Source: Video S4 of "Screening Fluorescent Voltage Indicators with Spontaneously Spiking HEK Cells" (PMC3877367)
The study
The authors engineered a clonal human HEK 293 line that stably expresses the voltage-gated sodium channel NaV1.3 and the inward rectifier potassium channel KIR2.1, without fluorescent markers, to use for testing fluorescent voltage indicators. They characterised its electrical behaviour by patch clamp and dye imaging.

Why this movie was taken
It is part of the low-magnification mapping of membrane voltage across a near-confluent, electrically coupled monolayer at room temperature. Cells were stained with the voltage-sensitive dye VF2.1.Cl (488 nm excitation, 510 nm longpass emission; brighter when the membrane is depolarised). Single grey panel, widefield, 4x objective. The time-averaged fluorescence was subtracted from each frame and contrast was scaled, so mid-grey is about the average, brighter is above it and darker is below it; individual cells are not expected to be visible. Recorded at 100 Hz (10 ms per frame if no frames were dropped), playback slowed 5-fold. Field of view 5 x 4 mm, about 10 µm per pixel; no clock or scale bar.

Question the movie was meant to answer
How is membrane voltage distributed across the monolayer, and how does that pattern change over time?

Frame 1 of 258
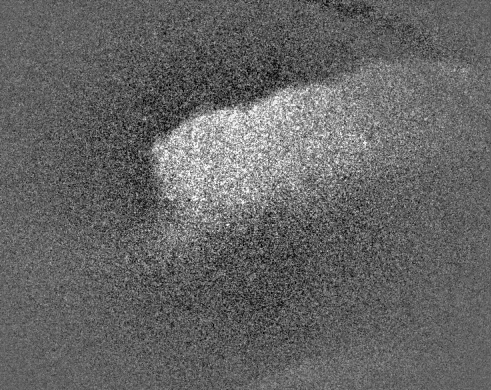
The monolayer is a sheet of excitable tissue built from very few parts, and it is already active. In each HEK cell, KIR2.1 holds the membrane near the potassium equilibrium potential and keeps NaV1.3 available to open. When a cell is pushed past threshold, NaV1.3 opens regeneratively and drives a fast upstroke. NaV1.3 then inactivates, KIR2.1 current (weak during depolarisation) pulls the voltage back down, and the cell is refractory until its sodium channels recover. HEK cells are known to couple through endogenous gap junctions, so current from a firing cell can bring its neighbours to threshold. VF2.1.Cl reports the resulting voltage, and the movie asks whether this activity is synchronous, local or travelling.

Here a band of cells roughly 1 mm wide and about 3 mm long is depolarised together, while cells on both sides sit below their time average, probably near rest. The band has a sharp upper border and a gradual lower one, as expected if the upper edge is a sodium-driven front and the lower edge is repolarising tissue, so I predict upward travel; one frame cannot prove it. The band also ends bluntly within the sheet, which could be the free end of a broken or rotating wave. Its fading toward the periphery may partly reflect uneven illumination.

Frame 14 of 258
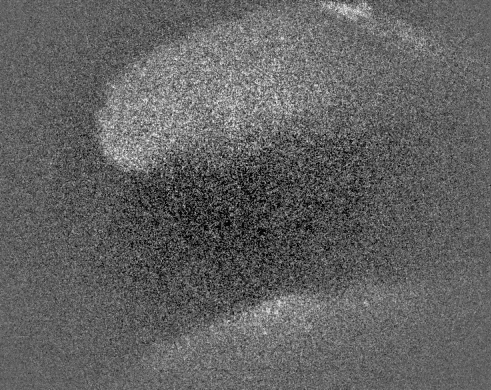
The cells are conducting a travelling wave. Over about 130 ms the upper front advances roughly 0.8 mm, about 6 mm/s, recruiting resting cells ahead while those behind fall below average, which confirms the predicted direction. The front stays fairly sharp, as expected if NaV1.3 regenerates the upstroke in each cell while coupling current brings the next to threshold. The trailing edge keeps pace, so at this speed the roughly 1 mm depolarised zone means each cell stays depolarised for about 0.2 s, presumably until KIR2.1 current restores rest.

The free end also pushes sideways by about 0.5 mm, and its leading edge now bends back toward the recovered cells. That is how a broken wave starts to curl, but no full turn is visible. A second front rises from below at similar speed, some 2.5–3 mm behind, implying that cells could be re-excited about every 0.5 s. A rotating wave could produce this repeat, as could a separate pacemaker. The dimming toward the periphery may be partly uneven illumination.

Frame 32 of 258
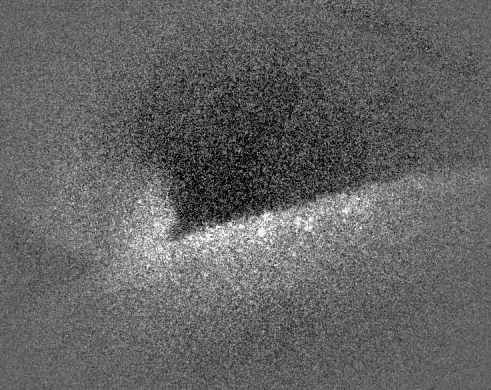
The curling wave and the rising wave have met and fused, and the curled end is carrying excitation beneath the place where the first band ended. The free end kept rolling inward: its front, which first faced upward, wrapped through outward and downward until its inner edge faced the recovered cells. Its downward edge moved steadily at about 5 mm/s. The upper part of the inner edge slowed to about 1 mm/s and nearly stalled, probably because NaV1.3 there was still recovering and because a tightly curved front loses much of its current into many resting neighbours. Lower down, the same edge crossed into the rested cells at about 6 mm/s.

The rising front also covered about 0.8–0.9 mm in 180 ms, roughly 5 mm/s. In the last 30 ms the facing edges collided farther out and vanished as separate fronts, as expected when each has refractory cells behind it. What survives is a notched front around a pocket of rested, excitable cells, with the arm as one wall and the rising front as the other. I expect the notch to close quickly from both sides. Around the old end of the band, excitation has now passed through a little more than half a circuit, so rotation is supported but not complete.

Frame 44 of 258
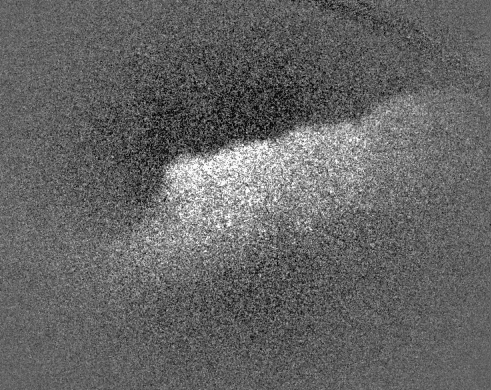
The fused wave closed its notch and now travels upward as one front, but it has a free end again. Cells in the pocket depolarised within about 60-80 ms. The notch floor climbed faster than the straight front beside it (about 8 versus 6 mm/s), as the meeting point of two fronts advancing at an angle must; the cells themselves were not clearly recruited faster than elsewhere. One of those fronts was the curled arm, which kept pushing into the pocket, so the arm helped to build the new band. Small, short-lived bulges along the front probably reflect local differences in coupling or excitability.

Meanwhile, the older cells of the curled arm fell below average, so the band now stops bluntly beside them. Over the last 40 ms this end climbed with the front but gained little ground sideways, probably because those neighbours were still partly refractory. As they recover, I expect the end to push outward and curl again. Excitation has by now passed outward, below and back up beside the band's end, nearly a full circuit in about 0.43 s, which favours rotation around that spot. The rising wave must still have an origin of its own, because it entered before the curl reached it.

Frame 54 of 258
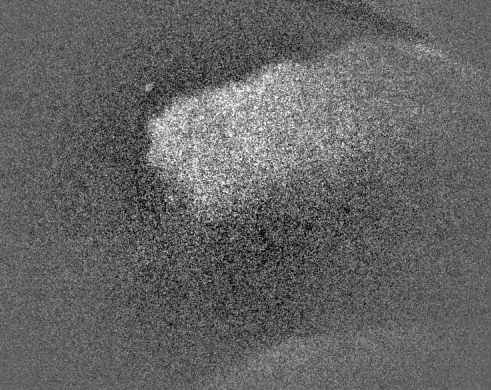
Excitation has now completed a circuit around the place where the bands end, and the free end is turning outward again as predicted. Cells just above and outside that spot fired about 0.49 s ago; since then the cells beside, below and on its inner side have fired in turn, and the first ones are firing again. This is local re-entry, with a path about 2 mm long, even though farther out the curled arm met the rising wave.

Over 100 ms the main front climbed about 0.6 mm (6 mm/s), while the blunt end gained only about 0.2 mm sideways. Neighbouring cells that fired last in the old curled arm have repolarised but are still slow to be recruited, probably because they are not fully excitable and because the end is tightly curved. Cells at the band's lower corner near the free end remain depolarised longest, probably because that former pocket fired late.

A third, faint front is rising from below, about 2.8 mm behind the first, entering about 0.49 s after its predecessor. It appeared before the present end had curled, so that end cannot have launched it; an off-field pacemaker or a larger circuit outside the view fits.

A spot under 0.1 mm across brightened about 0.2 mm ahead of the front. It may be a local depolarisation or a bright particle; it launches no wave so far.

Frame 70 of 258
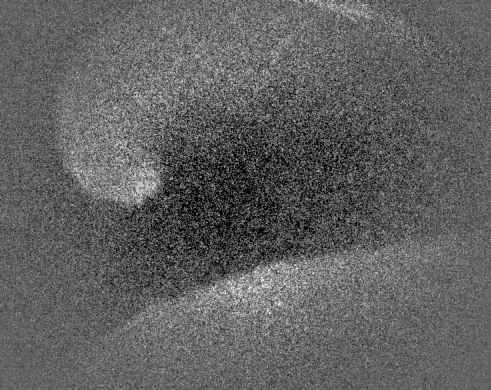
The neighbours that held back the free end are now firing, and the wave is curling through them. The outward edge sped up from about 2 mm/s over the previous interval to 6 mm/s, gaining 0.9 mm in 160 ms. From about frame 59 the tip also turned downward, accelerating from 2-3 to about 5 mm/s, and in the last 30 ms it began hooking into the repolarised cells behind the band. This acceleration fits excitability returning progressively, as NaV1.3 leaves inactivation, and an end that becomes less tightly curved as it grows. The tip stays bright because its cells fired last, while older parts of the band are repolarising, presumably through KIR2.1.

The isolated spot ahead of the front faded almost to background within 30 ms, before the wave arrived, and its cells then fired at their usual time. It was bright for only about 50 ms, against about 160 ms for a passing wave, so it was probably not a full action potential and did not help the front forward.

The next wave climbed about 0.8 mm (5 mm/s) and now lies about 1.1 mm below the hook. If both continue, they should collide in about 100 ms, repeating the earlier fusion. The second circuit around the band's end is under way, but this does not identify the source of the rising waves.

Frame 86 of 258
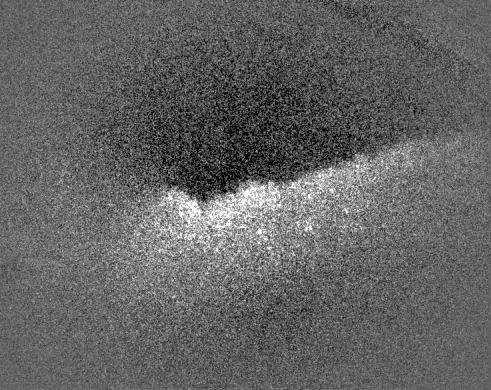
The curling end met the next wave about 80–110 ms into this interval, as predicted, and the two fused, but the inner part of the curl carried on around. Its downward edge kept moving at about 5 mm/s. The upper part of its inner edge crept at only 1–2 mm/s and then faded almost in place, probably because conduction failed in cells that were not yet excitable enough. Just below, excitation crossed into the rested cells at about 6 mm/s.

Farther out, where the fronts met head on, activity stopped advancing, presumably because each ran into the other's refractory cells. Cells in the corner between them fired quickly, leaving a shallow notch as the joined front rises at 5–6 mm/s. This collision comes about 0.49 s after the last and in the same place, so the local circuit and the incoming waves keep the same rhythm. At each pass the curl joins the incoming wave and becomes its new free end. The source of incoming waves remains unseen.

Small bright clusters stay fixed behind the front; they probably hold more dyed membrane or depolarise more strongly.

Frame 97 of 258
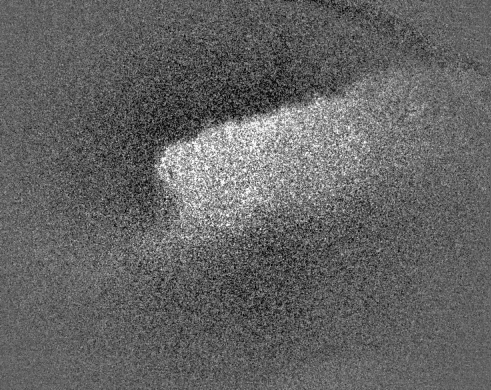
The joined wave has healed its notch and exposed a new free end, so the monolayer is back in the state it had about 0.49 s ago, and excitation is completing its second circuit around the band's end. Cells in the notch fired within 20–40 ms, as the curled arm and the rising front closed on them from two sides; the main front climbs at about 6 mm/s. The smaller steps along the front also smoothed out by about frame 95, as expected if lagging cells receive coupling current from several depolarised neighbours.

Cells of the old outer arm have meanwhile repolarised, leaving the band with a blunt side. Its upper corner now bulges outward above a still-indented flank, but at only about 2 mm/s. Cells beside that corner probably recovered first, so I expect sideways spread to speed up next.

The bright clusters faded with the band's trailing cells, so they report voltage rather than fixed dye.

A faint new depolarisation appears at the lower edge, about 2.8 mm behind the front. It again precedes any curl, so it was not launched by the present end and comes from outside the view.

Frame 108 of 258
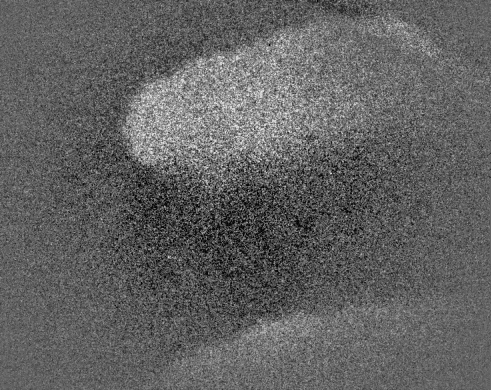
The free end has begun spreading sideways again, repeating the previous cycle's delay. The outward edge gained only about 1 mm/s for the first 40 ms, then about 3, and reached about 5 mm/s in the last 40 ms, while the main front held near 6 mm/s throughout. The delay could reflect cells that are still refractory, a tightly curved end that must excite many resting neighbours, or a weakly conducting spot, since the band stops at the same site in every cycle. NaV1.3 in other cells recovers from fast inactivation in about 15 ms at −90 mV (PMC6284583), and these neighbours have been repolarised for longer than that, so fast inactivation alone is unlikely to explain it unless their resting voltage is less negative. The older flank has repolarised, leaving a rounded tip of recently fired cells, but this tip has not yet turned downward.

One stretch of the front ran about 0.1 mm ahead, then its neighbours caught up within about 30 ms, consistent with local coupling current.

At the periphery, a thin arc of cells dark before the wave brightens as it arrives. It therefore reports real voltage change, probably with a larger optical signal from denser or more heavily dyed membrane.

The next wave climbs at about 5 mm/s, roughly 2.8 mm behind. I expect the tip to hook down towards it.

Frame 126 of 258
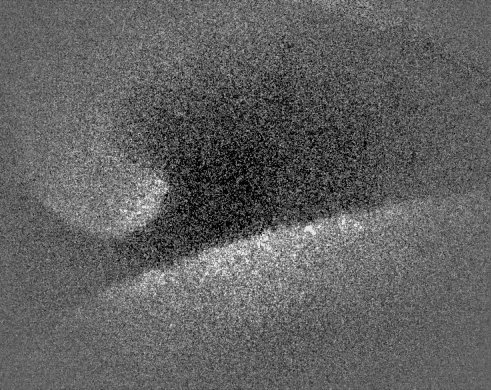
The free end has hooked down behind its own wave as predicted, and its arm is about to meet the next wave. The tip's lower edge barely moved for the first 30 ms, then travelled at about 5 mm/s, starting roughly 0.5 s after the previous cycle's downturn. The outward edge ran at 6 mm/s or a little more before fading toward the periphery. From about frame 117 newly fired cells formed a bright tip pointing into the repolarised cells, but this inner edge crept at only about 2 mm/s and stopped in the last 30 ms. Its neighbours had fired most recently, so NaV1.3 there is probably least recovered, and the tip's tight curvature would spread its current thinly.

The older wave has left the upper part of the field, and its cells have repolarised. The rising front held about 5 mm/s and is now roughly 0.5 mm from the arm. Closing at about 10 mm/s, they should collide within 40–60 ms. If the earlier cycles are a guide, the outer arm will end there while its inner part passes underneath and continues around.

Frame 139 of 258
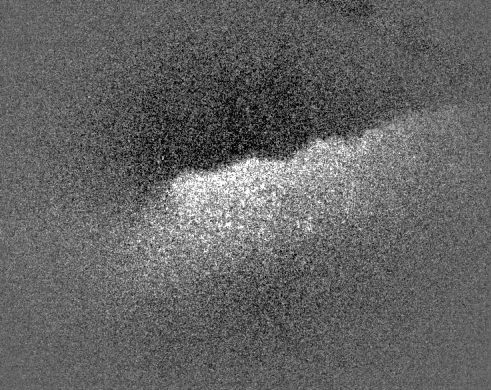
The curl has again merged with the next wave, its inner part passing underneath the old end to form one side of the new band. That band now carries a new free end. Farther out, the opposing fronts met within 20-40 ms, slightly sooner than I predicted. Cells in the corner between them then depolarised, the corner first advancing at about 8 mm/s, as expected where two fronts close at an angle. The main front held about 6 mm/s.

The corner also closed because its outer shoulder lagged. The upper part of the old inner edge faded rather than advancing, and the shoulder barely moved for 20 ms before climbing at about 3 mm/s. Its neighbours fired most recently, so they were probably still partly refractory.

By frame 139 the notch is gone and the old arm has largely repolarised, leaving a sloping flank. The third collision followed the second by about 0.49 s and in the same place, so the circling end and the rising waves remain in step. That steadiness suits either a pacemaker or a larger circuit behind the rising waves. No new wave is clear below yet.

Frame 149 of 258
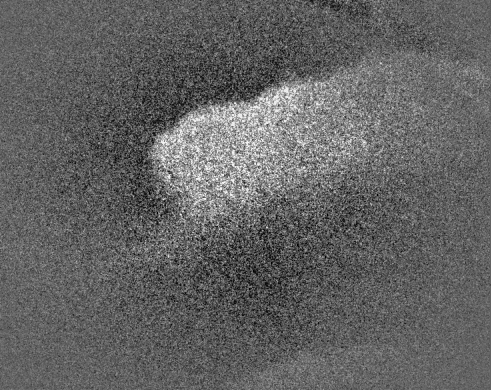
The new free end is in the slow phase of its cycle, held back by neighbours that have not yet recovered. Over 100 ms the main front climbed about 0.55-0.6 mm (close to 6 mm/s), while the end gained only about 0.2 mm sideways, roughly 2 mm/s. Its corner also climbed more slowly than the rest, so the front there now bends back into a rounded tip. Strong tip curvature spreads current over many resting cells, and NaV1.3 beside it is probably still partly inactivated; either could cause the lag.

The old arm, which lingered as a dim tail below the flank, has nearly repolarised. Along the main front, small steps filled within about 20-30 ms, again consistent with local coupling current.

The next wave became visible at the lower edge around frame 146, now roughly 2.8-3 mm behind. It again precedes any curl, so this tip did not launch it. I expect the flank to recover next, letting the tip spread faster and turn downward.

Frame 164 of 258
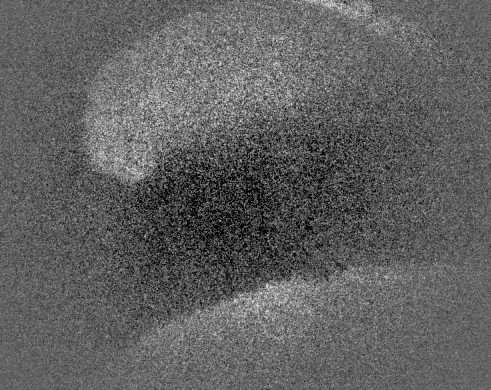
The cells holding back the free end are firing again, and the wave is now turning down behind itself, as predicted. Sideways spread starts at about 1 mm/s, reaches 5-6 mm/s by about frame 157 and holds there, roughly matching the main front, which is now leaving the field. This third repeat of the delay fits excitability returning gradually in those neighbours, but a blunter tip that spreads its current less thinly, or a fixed weak spot where the end is held, could also contribute.

The tip's lower edge stays put until about frame 157, then descends, reaching about 4 mm/s, roughly 0.49 s after the last downturn. Over the same period the band's former lower corner repolarises, leaving the recently fired tip as a distinct lobe that is only beginning to hook inward. The peripheral arc again brightens as the wave reaches it.

The next wave climbs steadily at about 5 mm/s and lies about 1.5 mm below the tip. If both continue, they should collide in about 150 ms, with the inner part of the curl again passing on around the old end.

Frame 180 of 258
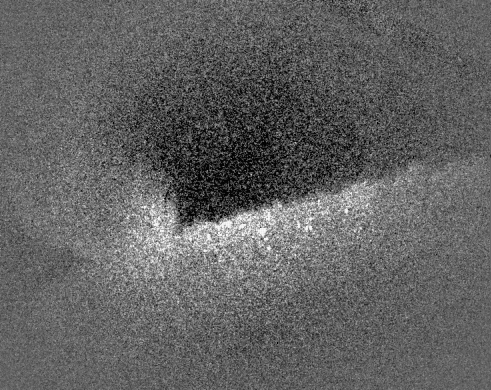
The outer part of the curl has met the next wave 130–160 ms into this interval, as predicted, and the two fused, while the inner part keeps circling. The arm's leading edge descended at about 5 mm/s, and the rising front kept a similar pace. The upper inner edge crept only about 0.1 mm, then stalled as its upper part faded, probably because the cells beside it were still partly refractory. Lower down, excitation crossed beneath it into the rested cells.

Cells in the arm and the new front now form a sharp corner around rested cells, which should fill quickly, leaving another free end. A wedge of unexcited cells remains between the waves on the outer side.

Collisions recur about every 0.49 s and in the same place. Four collisions this regular show that the local circuit and the rising waves share one rhythm. Two unlinked sources would be expected to drift apart, so one probably drives the other, or both belong to a larger pattern extending outside the view.

Small clusters light up as the front reaches them and stay put. The peripheral arc darkened after the old wave left, confirming that it reports voltage.

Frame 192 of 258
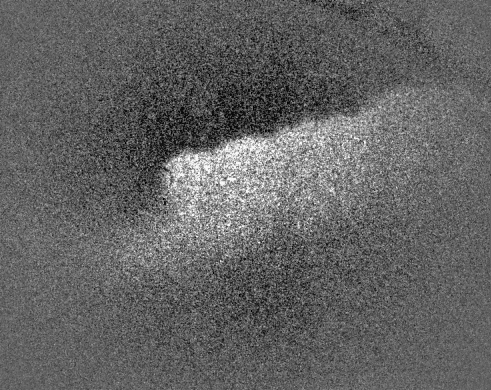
The rising wave and the inner part of the curl have joined into one band, which again carries a free end. Cells in the corner fired first: its floor advanced at about 10 mm/s for the first 20 ms, then slowed toward the 6 mm/s of the main front, and the notch was gone by about frame 186. The initial speed is expected where two fronts close at an angle and need not mean faster conduction from cell to cell.

The outer shoulder also let the corner catch up. It stayed almost still for 40 ms, then climbed at about 4 mm/s with almost no sideways gain, probably because the cells beside it had fired last and their NaV1.3 was still recovering. As the old arm repolarised, presumably through KIR2.1, the flank went from sloping to nearly upright, leaving a dim tail at its base.

A bulge near the middle of the front was level with its neighbours again within about 40-60 ms.

No new wave is clear below yet. If the 0.49 s rhythm holds, one should appear within about 30 ms, before this end curls.

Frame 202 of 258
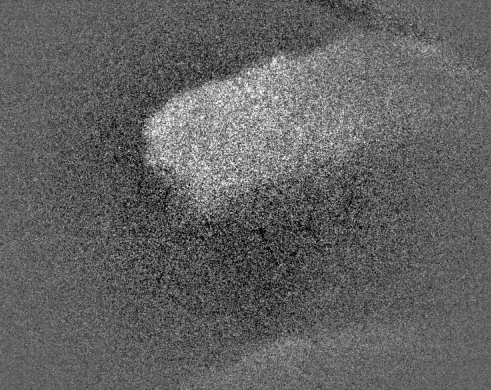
The next wave has arrived on schedule, while the free end is only beginning to spread sideways. A faint depolarisation reaches the lower edge around frame 195, about 0.49 s after its predecessor, then climbs at about 5 mm/s and lies some 2.9 mm behind the front. It again precedes any curl, so the rising waves start outside the view, from either a pacemaker or a larger circuit. Meanwhile excitation has completed a fourth circuit around the band's end, in step with them.

The main front climbs at 6–7 mm/s, but the end gains only about 0.2 mm sideways, with the last 30 ms at about 3 mm/s. Its upper corner first juts out over an indented flank, which then fills into a blunter, rounded tip. NaV1.3 probably recovers first beside that corner. The old arm's dim tail has repolarised, leaving the band's lower corner depolarised for now.

A step in the front smooths within about 30 ms, and the peripheral arc brightens as the wave reaches it. I expect faster sideways spread, then a downturn within about 50 ms.

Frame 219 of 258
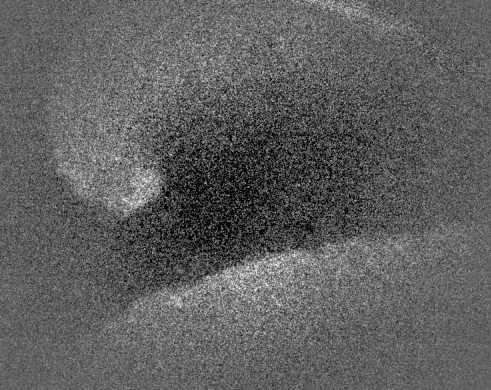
The free end has spread through its recovered neighbours and is hooking back behind its own wave, the fourth repeat of this cycle. Sideways spread picked up from about 4 mm/s to roughly 6 mm/s by frame 208 and held there, so the end gained about 1 mm in 170 ms. Its lower edge stayed put for about 60 ms, slightly longer than I predicted, then sped up from 3 to about 6 mm/s. This downturn came about 0.5 s after the last, so the delay keeps pace with the incoming waves.

From about frame 213, newly fired cells form a bright tip pointing into the repolarised tissue. Its inner edge first advanced at about 3 mm/s, then slowed to about 1, probably because the cells beside it fired most recently and have little NaV1.3 available. The main wave has left the field and the older band is repolarising, presumably through KIR2.1.

The next wave climbs at about 5 mm/s and lies roughly 0.9 mm below the hook, so I expect its collision with the outer arm in about 90 ms, near frame 228, while the inner part of the curl continues around.

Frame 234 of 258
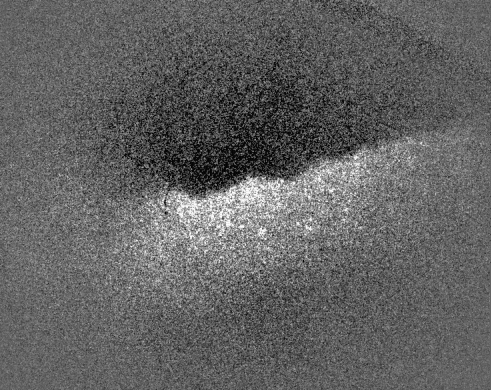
The outer arm met the rising wave for a fifth time around frames 227–229, as predicted and about 0.49 s after the last collision, while the inner part of the curl passed beneath the old end and into the new band. Until then the arm's lower edge and the rising front each advanced at about 5 mm/s. The upper inner edge gained under 0.1 mm, then stalled as its upper part faded, probably because the cells beside it were still partly refractory.

Cells in the corner then fired quickly. The notch floor moved at about 10 mm/s for 20 ms, then nearer 5 as the corner opened out, as expected when two angled fronts merge into one. The outer shoulder barely moved, so only a shallow dip remains beside it. On the outer side, the wedge of unexcited cells closed progressively outward as the two fronts merged.

A thin, thread-like line has become visible beside the shoulder, within about 0.1 mm of where every band has ended. It stays in place and does not follow the waves, so it is probably a fibre or a flaw in the sheet. Waves cross parts of it, so it is not a complete barrier, but it could mark the spot that holds the end.

The peripheral arc has darkened again with repolarisation. I expect another slow-spreading free end, and a new wave below near frame 244.

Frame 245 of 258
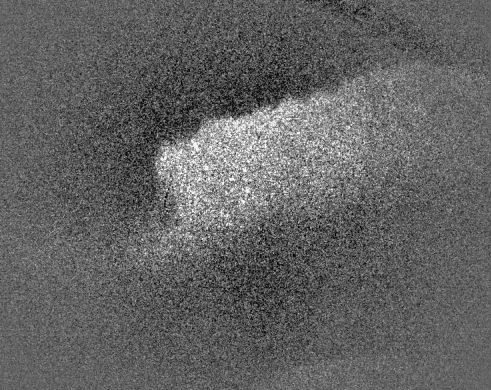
The joined wave has again shed the old arm and carries a blunt free end, just as the next wave enters below. The main front climbs about 0.7-0.8 mm in 110 ms (6-7 mm/s), and dips along it fill within 20-30 ms, consistent with local coupling current. The outer shoulder hardly moves for the first 20 ms and then climbs more slowly, so the front beside the free end now lags in a small step.

As the arm's cells repolarise, presumably through KIR2.1, the sloping flank becomes upright by about frame 241. Its upper corner then juts out over an indented flank, gaining about 0.2 mm sideways (roughly 3 mm/s), while a dim tail of late-firing cells remains at the base. NaV1.3 has probably recovered further beside the corner than lower down.

The new wave becomes visible around frames 243-245, as predicted, keeping the rhythm near 0.49 s and again preceding any curl. At that rhythm, the tip should turn down only around frame 257, near the movie's end.

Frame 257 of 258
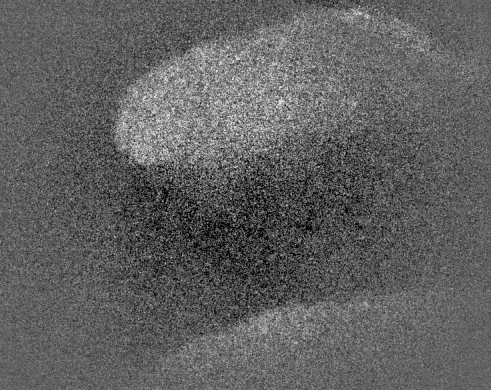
The free end is breaking out of its slow phase, but the movie stops before it clearly turns down. For about 40 ms it gains only about 1 mm/s sideways, then about 3, reaching 5-7 mm/s by frame 257, close to the main front's 6 mm/s. This again fits excitability returning gradually, or an end that conducts better as it becomes blunter. The step beside the end fills within about 20 ms, leaving a smooth, rounded lobe.

The lobe's lower edge has not clearly descended, so the downturn I predicted near frame 257 remains unconfirmed. The band's former lower corner lingers, then repolarises by frame 257, presumably through KIR2.1. The peripheral arc brightens as the wave arrives.

The next wave climbs at about 5 mm/s and lies some 1.8 mm below the tip, so any collision would fall after the recording.

Overall, voltage spreads as travelling bands repeating about every 0.49 s. Their free ends circle one fixed spot, always in the same direction, and five circuits have been completed. The outer part of each arm meets a wave rising from outside the view, whose source remains unseen.

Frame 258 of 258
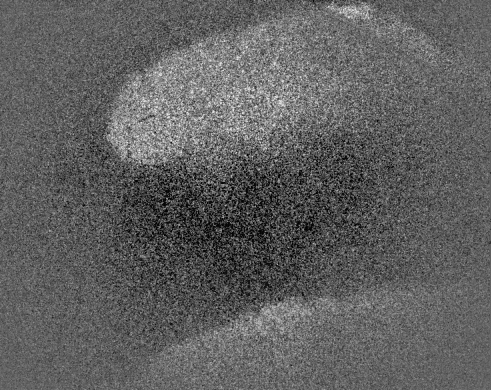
The free end is still spreading into recovered neighbours in this last 10 ms, but its cells have not yet begun to fire downward. The outward edge gains just under 0.1 mm, compatible with the 5-7 mm/s of the previous frames given how grainy the edge is, while the lobe's lower edge stays put. The final downturn therefore remains unseen. Cells just below the lobe are probably still short of available NaV1.3, although one frame cannot exclude a slow start.

Older parts of the band behind the lobe dim slightly, presumably as KIR2.1 restores rest, so the recently fired cells stand out more. The next wave advances about 0.05 mm, still close to 5 mm/s.

The movie thus ends mid-cycle, with newly fired, repolarising and resting cells side by side. Coupling carries excitation from cell to cell without making the whole sheet fire together.

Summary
The monolayer behaves as an excitable sheet. Cells fire, coupling current brings neighbours to threshold, and a refractory period limits immediate re-firing. NaV1.3 probably drives each upstroke and KIR2.1 probably restores rest; HEK293 cells have gap junctions of their own (Cx43 and Cx45, PMC11346430) that could carry the current. VF2.1.Cl shows only voltage, so these molecular roles are inferred.

Over about 2.6 s, depolarised bands roughly 1 mm wide climbed at 5–7 mm/s, each cell staying depolarised for about 0.16–0.18 s. Each band ended at the same spot. From there its free end spread slowly, sped up, curled down behind its own band and passed beneath the spot into the next band. Excitation thus circled a fixed core in one direction, completing five circuits of about 0.49 s each. Farther out, the curled arm met a wave rising from below, at about 0.31, 0.80, 1.28, 1.77 and 2.27 s. The outer fronts vanished there, and the inner curl became the new band's free end. A sixth end was spreading when recording stopped. New waves always entered before the current end curled, so their source lies outside the view.

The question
Voltage is unevenly distributed: depolarised bands travel between zones of resting or recovering cells, and the pattern repeats about every 0.49 s. Frames 1, 50 and 99 show the same phase, a band with a free end; frames 23, 70 and 219 show it curling; frames 29–36, 128–129 and 227–229 show the outer collision and the inner curl passing into the next band.

The movie answers clearly how the pattern moves within this field: local re-entry around one spot, meeting a wave train of the same period. It answers only partly for origin, because the source of that train is not in view. Subtracting the average also leaves relative voltage: neither millivolts nor true resting level can be read. Weaker signal at the periphery probably reflects, at least in part, weaker illumination.

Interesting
1. The core stays in place to within a few hundredths of a millimetre, about 0.1 mm from a thin thread-like line that becomes visible late in the movie (frames 234–250). Inexcitable objects are known to anchor spiral waves (PMC9524168), so a flaw there may hold the end. The fixed core is certain; the thread's role is a guess, since waves cross parts of it. Image the core at higher magnification, then make small gaps in fresh sheets.

2. The local circuit and the rising waves keep the same period, and their collision line stays put for five cycles. Two unlinked sources should drift apart, so one probably drives the other, or both belong to a larger circuit. The locking is secure, its direction unknown. Image a wider field and reset the rhythm with a single stimulus.

3. Free ends start at 1–3 mm/s although the cells beside them have been repolarised for over 100 ms, whereas NaV1.3 elsewhere recovers from fast inactivation in about 15 ms at −90 mV (PMC6284583). Slow inactivation, a less negative resting voltage, front curvature or a weak spot could add to the delay. The slowness is fairly secure; the cause is open. Test paired stimuli in sheets of different geometry alongside patch-clamp recovery curves. Notches close at 8–10 mm/s mainly because two angled fronts meet.

